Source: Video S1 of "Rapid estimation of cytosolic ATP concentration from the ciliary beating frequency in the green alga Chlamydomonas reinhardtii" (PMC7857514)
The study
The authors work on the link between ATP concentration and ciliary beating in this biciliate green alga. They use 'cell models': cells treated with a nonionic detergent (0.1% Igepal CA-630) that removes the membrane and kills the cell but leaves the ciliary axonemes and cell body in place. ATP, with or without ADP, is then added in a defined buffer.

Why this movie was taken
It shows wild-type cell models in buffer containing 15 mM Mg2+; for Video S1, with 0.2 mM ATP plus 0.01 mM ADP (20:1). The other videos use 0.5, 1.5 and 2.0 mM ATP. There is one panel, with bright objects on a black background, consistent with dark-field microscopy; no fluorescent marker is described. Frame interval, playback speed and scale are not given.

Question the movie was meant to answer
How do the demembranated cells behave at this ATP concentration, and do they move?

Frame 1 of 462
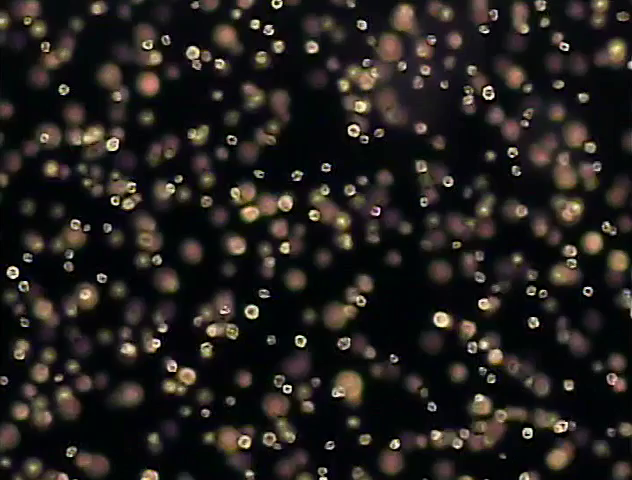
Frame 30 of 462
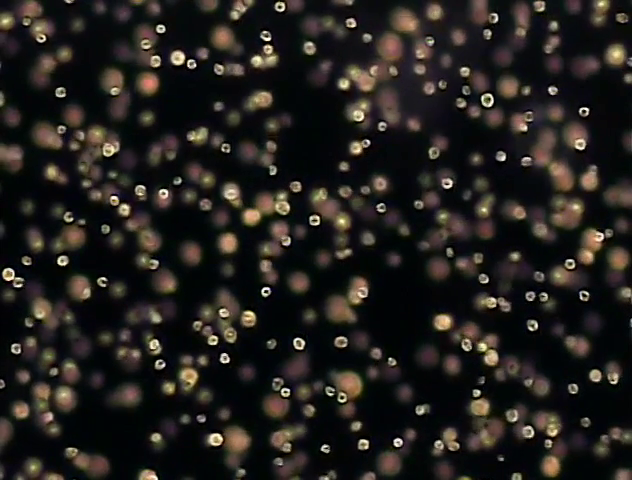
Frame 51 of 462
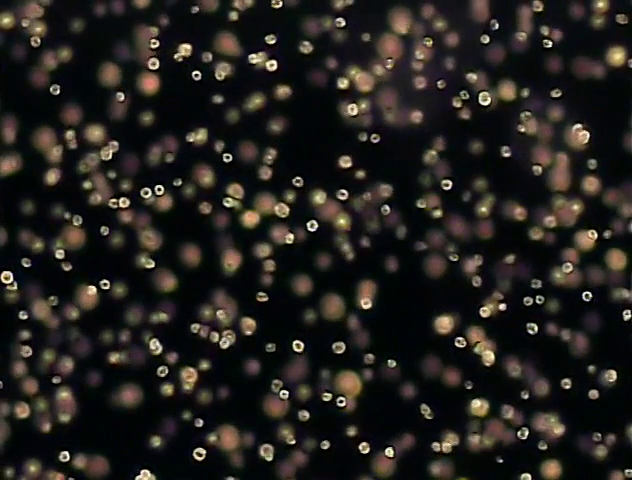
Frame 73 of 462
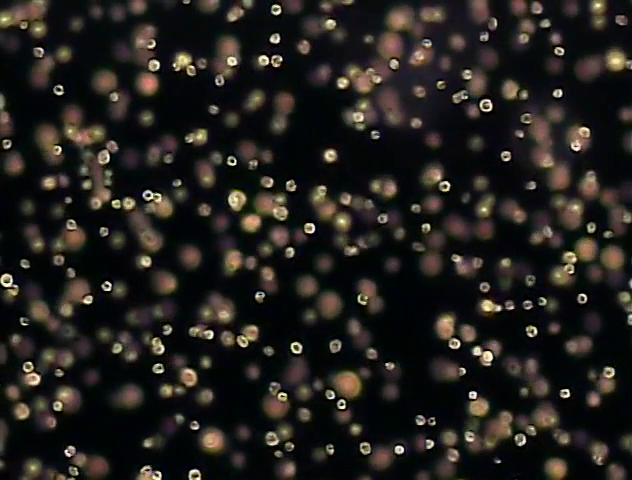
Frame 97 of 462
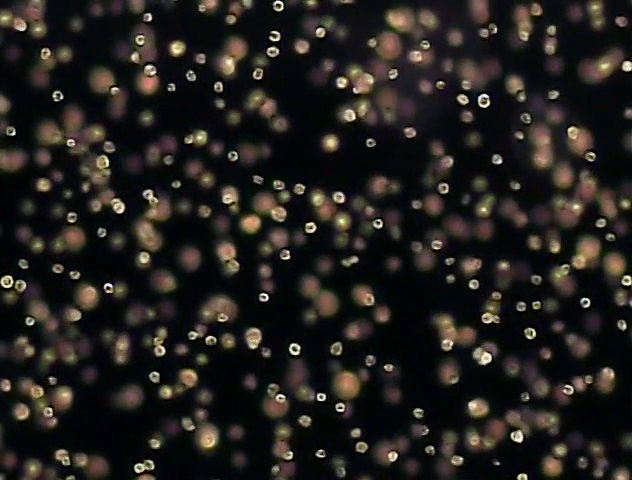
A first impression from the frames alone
One cell model loops about once every 60 frames, and its outline seems to alternate between ring and flattened oval once per loop. Seen: this small body swings sideways and back about seven times on top of a slow drift. It reaches the same extreme near frames 30, 93, 145, 208, 264, 330 and 396, so the period stays at roughly 60 frames. Near frames 51, 106, 235, 295, 353 and 421 its outline looks narrower and tilted; between those times it is closer to a round ring. Inference: the body tilts or rolls once per loop. A flat circle driven by one cilium would keep the same face toward the viewer, whereas a helix or a tilted circle would not. The notes left these two explanations open, so outline phase might separate them.

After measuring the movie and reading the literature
Revived dead alga turns over on each loop
One detergent-killed algal cell revived with ATP showed the same sequence of outlines in all six full loops of about 61 frames, which means it turns out of the image plane as it circles, in line with the slow body rotation already known for this alga.

Demembranated Chlamydomonas cells are dead, but their axonemes beat again with ATP. One small cell model just left of centre swings back and forth seven times while drifting. Tracked frame by frame, its period is 61 frames, SD 3.3.

First, what went against a wider story. Automatic fits of other looping bodies do not show that outline reveals path tilt: agreement in 1 of 9 in this movie, no better than chance, and 7 of 16 in mmc2. Blurred bodies were not a clean negative control. So the conclusion below is for one body.

For that body the outline changes in step with the path. All six full loops show the same order: round ring, sideways egg with its point to the right, tilted egg, notched upright form, ring. A pattern learned from five loops predicts the sixth every time (R2 0.56 to 0.79). The first reader's 'ring to oval once per loop' needs correcting: elongation peaks twice per loop, with different axis directions, so the complete outline repeats once. Elongation alone is not significantly locked; direction is needed. Overlap with a dim neighbour spoils short stretches only, and no compression rhythm was found.

A rigid body circling flat, with one face to the camera, can give only the second loop harmonic here. That explains 0.6% of variance, against 72% for the first harmonic, and predicts no held-out loop. Other bodies do show the second-harmonic pattern, so the measure can find it. I commit to out-of-plane turning once per loop, about 85%.

The path is less certain. Outline and path each give a tilt near 75 degrees, suggesting a tilted, almost closed loop, but the failed population test leaves this at about 50%. A long helix along the drift is disfavoured, because the swing runs nearly along the drift; a short helix is not. Neighbouring tracked bodies drift similarly while the blurred background moves less, so flow and swimming are not separated. Outline and path turn in the same sense in 9 of 9 locked bodies here and 15 of 16 in mmc2.

Cause is untested: cilia are not resolved and no frame rate is given. The paper measures beat frequency only, in the parts, Figures 1 and 2 and Fig. S3 examined. Rotation of revived one-cilium models (PMC12053360) and body rotation of live cells on helices (PMC7617974) are known. What remains new is one wild-type revived cell seen turning out of plane: real, but ordinary.

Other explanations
1. Flat circle, same face to the viewer: rejected for this body (R2 0.006; 0 of 6 held-out loops). Under 3%. Other bodies do show the second-harmonic signature (5 of 9 locked in main).
2. Helix: about 30%. A long helix along the drift is disfavoured because rigid helical motion cannot oscillate along its axis, and the swing (161 deg) lies about 21 deg from the drift (140 deg). Nearby tracked bodies drift similarly (median -0.036, +0.045 versus -0.069, +0.058 px/frame; n=19), but the blurred background moves much less (-0.005, +0.010), so flow versus own swimming is unresolved. A short-pitch helix is not excluded.
3. Passive tumbling in flow: about 8%. Against: steady period, different periods in neighbours, and median outline period shortening over files (34.6, 20.5, 19.1, 14.1 frames); fast bodies are lost in mmc4, and identity of files is inferred.
4. Overlap or compression: about 2%; the sequence is as clear in unoverlapped loops.
5. Focus change with depth: brightness follows loop phase (R2 0.66), so depth may change; it could alter apparent size but hardly turn the axis and notch. About 3%.
6. Active shape change: about 1%; the same notch returns each loop.

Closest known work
PMC12053360 (opened; nearest): demembranated ATP-revived models of the one-cilium mutant uni1 rotate with little translation. Same: revived dead cells rotating nearly on the spot. Different: one cilium, in-plane body angle, no out-of-plane turn.
PMC7617974 (opened): live two-cilia cells rotate at 1-2 Hz on left-handed helices; non-planar beat gives roll, a small force difference gives the (super)helix. Same: body turn coupled to path. Different: live cells.
PMC9683786 (opened in passages): confined live cells with biased circling; no body outline.
PMC8531007 (abstract only): Tetrahymena helices.
Left as new: outline-resolved out-of-plane turning in one wild-type revived model, 6 of 6 loops. Older cell-model papers lie largely outside this collection and were not read.

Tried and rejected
Fixed-threshold outlines gave false aspect ratios up to 3.8, replaced. First population run returned nothing, redone. Outline tilt as a general predictor of path tilt: not supported in main (1 of 9), partial in mmc2 (7 of 16), too few in mmc3 (0 of 2) and mmc4 (1 of 2); image axis within 15 deg in 4 of 9 and 8 of 16 against chance 3.0 and 5.3. Harmonic type against path tilt: Spearman 0.54, p=0.055, n=13; edge-on paths 20 of 25 first-harmonic, near face-on paths only 2 of 6 second-harmonic. The target itself is not among the 9 locked bodies, because the coarser automatic outline explains only about 0.31 of its variance. Out-of-focus bodies failed as a negative control (54% 'periodic' in main).

